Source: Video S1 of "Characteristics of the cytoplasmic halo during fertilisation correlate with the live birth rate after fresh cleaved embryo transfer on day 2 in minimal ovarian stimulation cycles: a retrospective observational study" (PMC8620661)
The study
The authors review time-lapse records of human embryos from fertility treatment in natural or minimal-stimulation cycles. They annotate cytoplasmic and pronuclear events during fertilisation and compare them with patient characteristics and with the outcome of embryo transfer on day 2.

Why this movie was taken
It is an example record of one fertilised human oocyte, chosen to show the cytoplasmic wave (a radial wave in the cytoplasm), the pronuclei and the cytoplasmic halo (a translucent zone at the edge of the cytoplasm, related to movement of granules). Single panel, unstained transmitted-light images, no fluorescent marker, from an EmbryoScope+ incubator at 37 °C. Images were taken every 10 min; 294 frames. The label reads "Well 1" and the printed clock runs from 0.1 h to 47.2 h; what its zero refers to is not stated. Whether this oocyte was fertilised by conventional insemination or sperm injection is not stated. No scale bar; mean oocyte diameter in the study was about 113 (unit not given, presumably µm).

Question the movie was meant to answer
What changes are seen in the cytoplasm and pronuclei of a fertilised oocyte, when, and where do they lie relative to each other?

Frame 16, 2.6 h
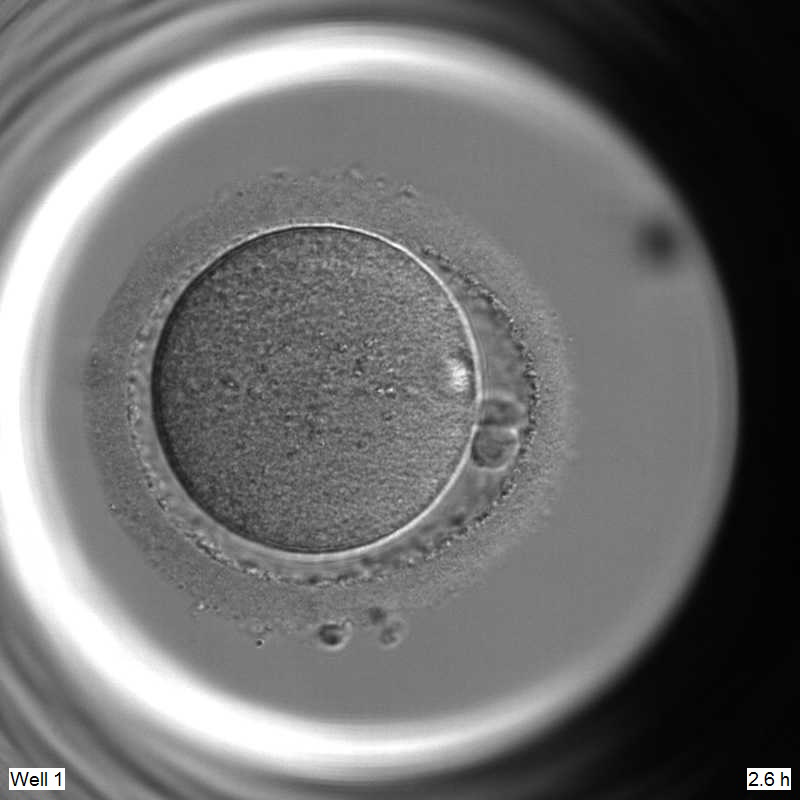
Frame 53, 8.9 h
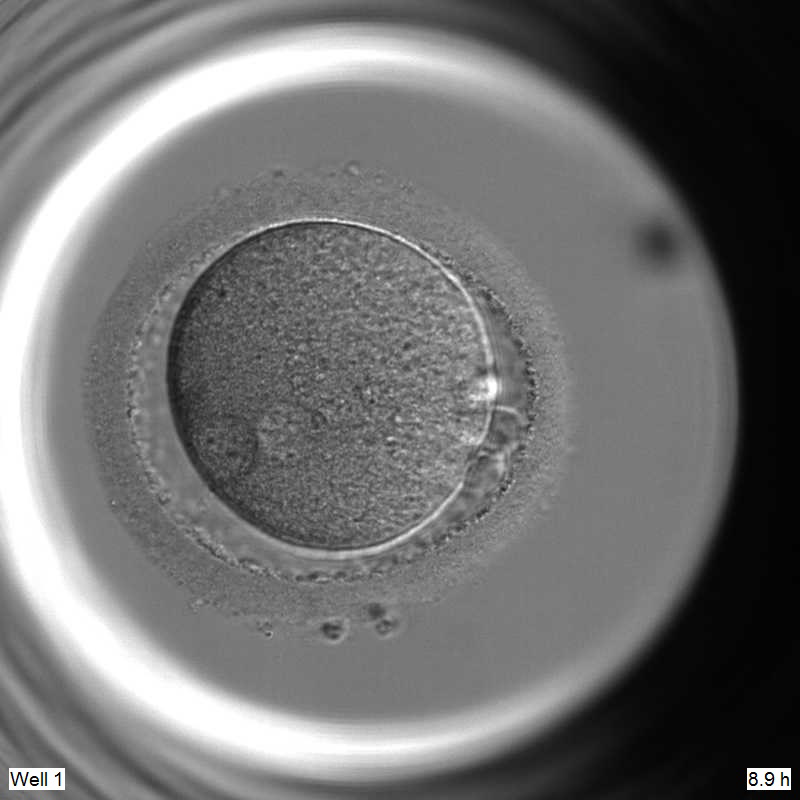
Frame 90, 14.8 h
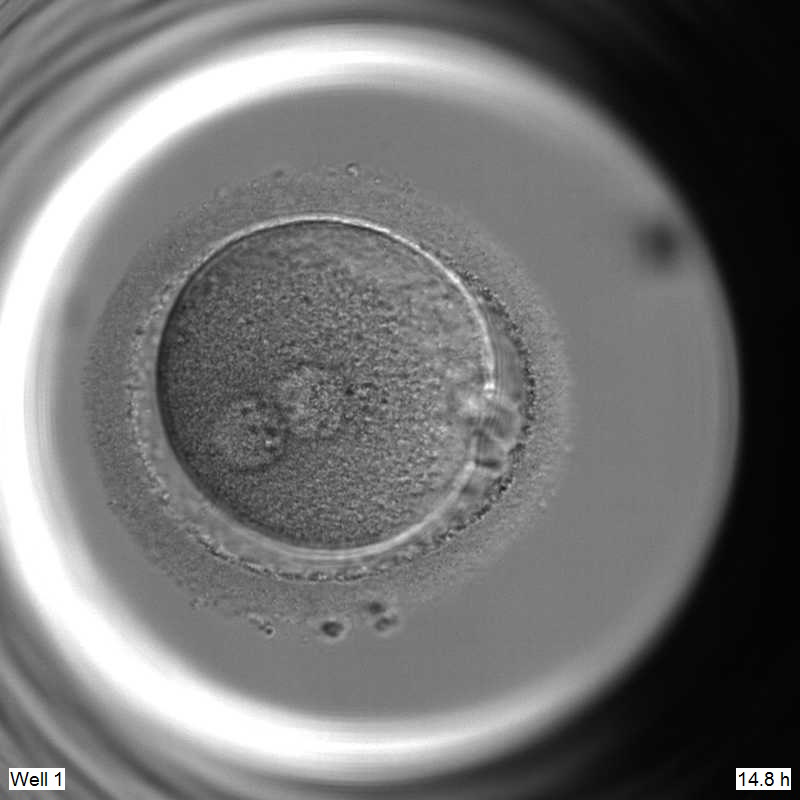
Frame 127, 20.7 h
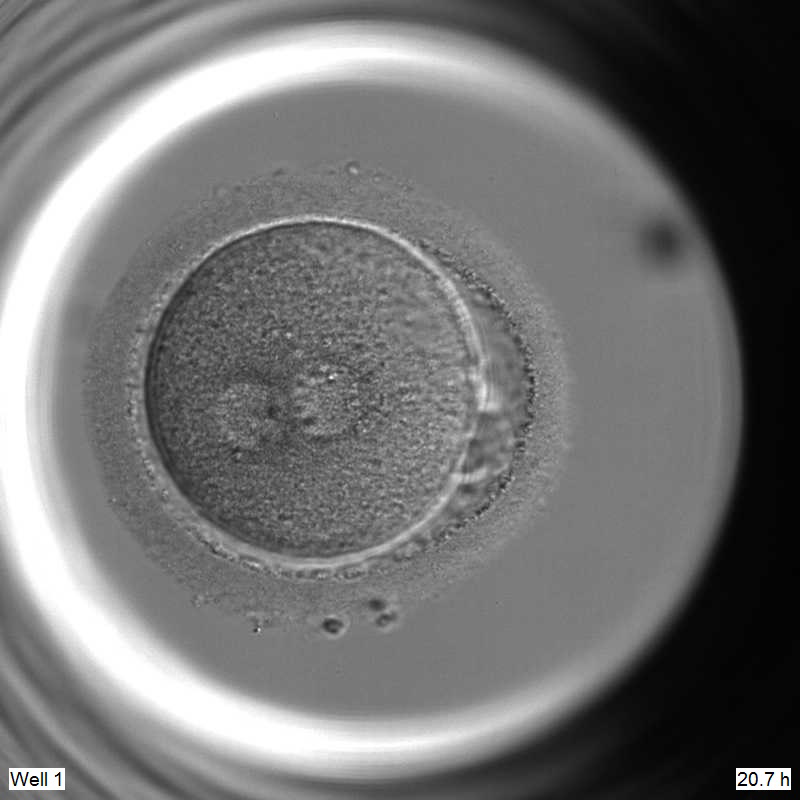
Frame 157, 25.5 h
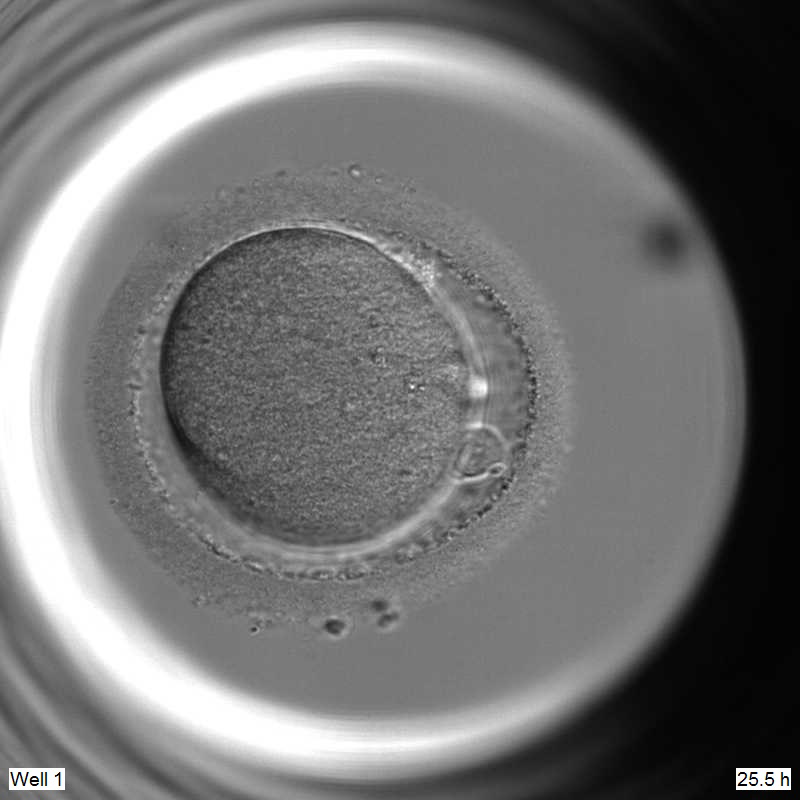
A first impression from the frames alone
A refractile patch appears abruptly and then keeps nearly the same place relative to the zona for over 30 h. Seen: the patch is absent at about 2.3 h and present at 2.6 h. A bright patch or lobed body then recurs at nearly the same place relative to the zona through zygote shifts, first cleavage, two-cell rotation (exposed as a lobed perivitelline body at 28.6 h) and again over the upper two-cell blastomere to about 36.5 h. Cells move past it. Inference: it is an extracellular body above or below focus, not cytoplasm. Its sudden onset, over an hour before the wave, fits extrusion of the second polar body out of plane, an event the notes could not identify. Identity across all these times is not proven.

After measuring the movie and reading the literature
Bright patch is probably the second polar body
A bright spot that appears at the edge of one human egg about two and a half hours into the recording is most likely the second polar body, lying outside the cell and out of focus, near which it is still seen after the first division as the cells turn past it.

What could not be tested comes first: no other focal planes and no DNA stain were available, so the patch's depth, nature and identity over time are inferred, in one embryo.

A human egg finishes meiosis after sperm entry by pushing out a second polar body near the first. Here the first polar body, two-lobed, is visible from the start. No second extrusion is seen in focus; the reader noticed a bright patch beside it instead.

The patch is real. A cytoplasmic region above the polar bodies has almost no bright pixels in 9 of 9 frames 6-14, 7% in frame 15 (2.4 h) and 16-41% in all 15 frames 16-30, while six controls stay below 3%. No focus jump or splice falls there.

Its steady place is less firmly measured. The zona hardly moves, and my tracker stays within 20 px of one point in 180 of 213 frames. But it gives the same place in 9 of 9 frames before the patch exists, because it finds the cell membrane. The claim therefore rests on crops: across first cleavage, frames 156-179, a patch or lobed body is visible in 24 of 24 frames within roughly 30 px, though smeared in 159-161. Early on it shifts more, and at frames 67-100 it is a streak.

The strongest frames follow cleavage. In 4 of 4 frames 175-178 a lobed body lies bare outside the cells. By 187 the edge of the rotating blastomere has passed over it; at 183 and 185 it is seen part through the cell, part outside. From about 28 h it is an extracellular, out-of-focus body.

That it is the second polar body is inferred. The time fits published values of 3.03 +/- 1.21 h after ICSI and 3.6-4.0 h from the start of time-lapse, and Video 2, where extrusion is seen at 2.9-3.1 h. The Methods suggest an ICSI egg.

Against it: pronuclei first appear far from the patch, as also in Video 2, and the out-of-focus polar body in Video 2 looks dark, not bright. Video 2 also does not support a fixed place: the body beside its cleavage gap lies about 40-60 px from the earlier position. A first-polar-body fragment remains the main rival.

The paper's text, Fig. 1 and Tables S1-S4 do not report this patch. The nearest paper, PMC11989818, already describes this body's timing and shape changes. The reader's inference is probably right, but the event is ordinary; only the long stay near one place is unusual, and it was seen in one of two embryos.

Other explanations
1. Anucleate fragment, or piece of the first polar body: about 0.08. For: the first polar body is two-lobed and changes shape. Against: both lobes persist beside the patch after onset; PB2 would then be elsewhere and unseen.
2. Different bodies before and after first cleavage: about 0.07. For: 10-min stills, smeared at 159-161, and first-polar-body material moves left at 158-160; in Video 2 the polar body does not hold its place. Against: a patch is visible in all 24 frames 156-179.
3. Refractile area inside the cytoplasm: about 0.03 for the whole record; not excluded for frames 16-30 alone. Against: checks.
4. Focus jump, splice or illumination: <0.01.
5. PB2 already out at 0.1 h as one of the two lobes: about 0.05, overlapping rival 1. Possible if the clock starts at loading of a conventionally inseminated egg; less likely given pronuclei at about 6.5-7 h and first cleavage at about 26 h, typical of hours after ICSI (established knowledge).

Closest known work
Nearest: PMC11989818 (opened, passages): time-lapse of PB2 from extrusion to first cleavage in 282 human ICSI zygotes, with static, amoeboid, shrinking, fragmenting and ruffling behaviour. Same event, similar time, similar shape changes. Differs: passages read stop at first cleavage and do not treat an out-of-plane PB2 or its place relative to the zona.
PMC10794723 (opened, passages): PB2 3.03 +/- 1.21 h after ICSI; timing only.
PMC6814755 (opened, passages): monkey zygotes, polar bodies swept into the furrow and left between blastomeres. Same: body ends near the cleavage gap. Differs: here the cells then rotate past it.
PMC4380896 (opened, passages): defines t2PB in routine annotation; no position.
PMC8620661 (source, opened).
Left as new: only the long stay near one zona position, in one embryo.

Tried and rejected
Brightest-spot tracker as a test of position: rejected as proof before cleavage, because with no patch present (frames 6-14) it gives the same place in 9 of 9 frames; its contrast is also not specific, since frames 1-5, in a different focus, give 38-45 without the patch. Invalid in much of 174-180 and after 228. Circle fit plus ring sampling: shows the onset but the fit wanders in some frames. Inner-zona registration drifts by several px; outer debris used instead. Perivitelline contrast in Video 2 includes the membrane and was not informative. Video 2 as support for the body keeping its place: withdrawn after a check. First attempt to load all frames ran out of memory.

